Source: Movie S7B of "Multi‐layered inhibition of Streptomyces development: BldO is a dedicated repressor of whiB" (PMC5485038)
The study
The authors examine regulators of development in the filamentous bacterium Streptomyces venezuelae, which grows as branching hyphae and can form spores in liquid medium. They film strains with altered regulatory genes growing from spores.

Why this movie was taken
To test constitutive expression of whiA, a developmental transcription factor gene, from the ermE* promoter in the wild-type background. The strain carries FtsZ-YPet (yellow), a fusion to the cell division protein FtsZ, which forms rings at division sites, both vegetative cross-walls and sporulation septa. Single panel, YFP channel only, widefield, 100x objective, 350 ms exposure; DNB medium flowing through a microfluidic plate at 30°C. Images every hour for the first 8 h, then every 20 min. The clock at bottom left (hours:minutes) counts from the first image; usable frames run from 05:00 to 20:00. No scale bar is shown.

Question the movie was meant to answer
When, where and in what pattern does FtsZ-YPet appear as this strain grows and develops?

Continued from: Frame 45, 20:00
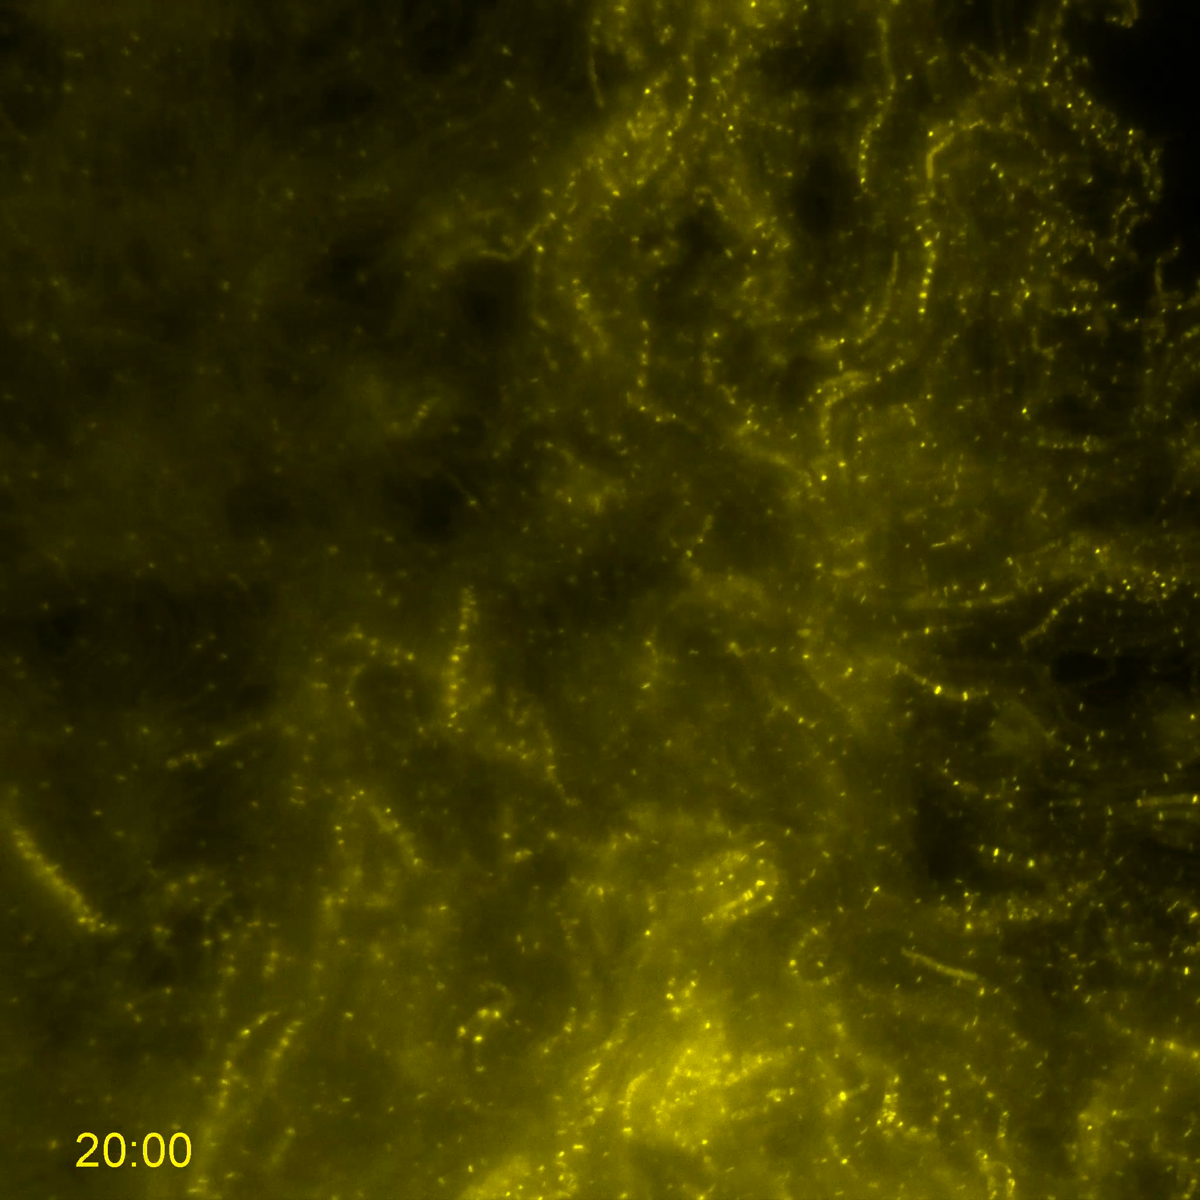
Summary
*Streptomyces venezuelae* uses FtsZ in two ways: occasional rings build cross-walls in growing hyphae, and ladders of rings cut hyphae into prespores. WhiA normally helps trigger the second mode together with WhiB, partly by activating ftsZ; neither works without the other [PMC4850268]. Here whiA is presumably also supplied from ermE*.

From 05:00 to about 09:20 the mycelia grew vegetatively. Tips advanced, branches multiplied, and single irregular FtsZ-YPet bars formed behind the tips and within older trunks. The first ladders appeared at about 10:20 to 10:40, at the upper right and in the lower-central mat, and many were unmistakable by 12:20. Each filled in along its hypha within about an hour. Committed hyphae kept brightening while an isolated unladdered hypha stayed dim, suggesting local FtsZ production. New ladders kept starting until about 18:00. In the oldest ladders, bars gave way to uneven spots or an even glow after two hours or more, and from about 14:20 the hyphae kinked into strings of rounded spores, confirmed in transmitted light. Others, such as the left-central ladder, still held their rings at 20:00. Entry was staggered over hours and most of the mat never visibly sporulated, so added WhiA did not force immediate or synchronous sporulation.

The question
The movie answers when, where and in what pattern FtsZ-YPet appears. At 05:00 and 09:20 the signal is mainly single, irregular bars, absent from most newest tips. At 12:20 regular ladders occupy the upper-right loops, upper-central bundles, parts of the central and lower-central mat and a hypha beside the right-hand plate edge. At 17:00 late ladders in the left-central mat and at the left edge coexist with decaying older ones; at 20:00 the oldest are spore chains and the late ones are dimmer. In the study's parent-strain film, germ tubes show at about 05:00 and ladders from about 13:00, also staggered, so roughly 8 hours; here the interval from first germ tubes is 9 to 10 hours. In the film assigned to constitutive whiB, by contrast, ladders fill most hyphae by about 05:40. WhiA supply therefore shows no sign of hastening sporulation, whereas WhiB may be limiting. This rests on one field per strain with uncertain starting ages. WhiA level is not visible, and the strain assignment rests on file order.

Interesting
1. The dense upper-left mycelium showed few clear ladders and no spore chains even at 20:00, while much of the right side laddered by 12:20. Its single bars also became scarce after about 11:00. Local nutrients, a secreted signal or lineage might set commitment. The regional difference is fairly certain, although out-of-focus layers could hide ladders and bars; the cause is unknown. Varying flow and starting density, alongside a reporter for BldD or c-di-GMP activity, would test this.

2. Some short runs of bars did not mature, such as the side-branch cluster at 09:20 and several rows beyond the right-hand plate edge, which smoothed out after 17:00 without visible spores. Hyphae may need a threshold of FtsZ, or of stabilisers such as SepF or the dynamins, to commit. Confidence is moderate, because 20-minute sampling and overlap limit tracking. Imaging every minute while titrating ftsZ or labelling stabilisers would help.

3. Ladders differ in how long their rings last. Plate-edge rings broke up about two hours after becoming clear, close to the wild-type ring lifetime of about two hours reported elsewhere [PMC8748795]. The left-central rings narrowed by about a quarter by 16:40 and still stood in place at 20:00. Late septation may be slow or stalled there. Confidence is moderate, since focus could mimic narrowing and that hypha lies in a thick mat. Super-resolution imaging with a membrane or fluorescent D-amino-acid label, plus a low-exposure control, would separate slow constriction from arrest.

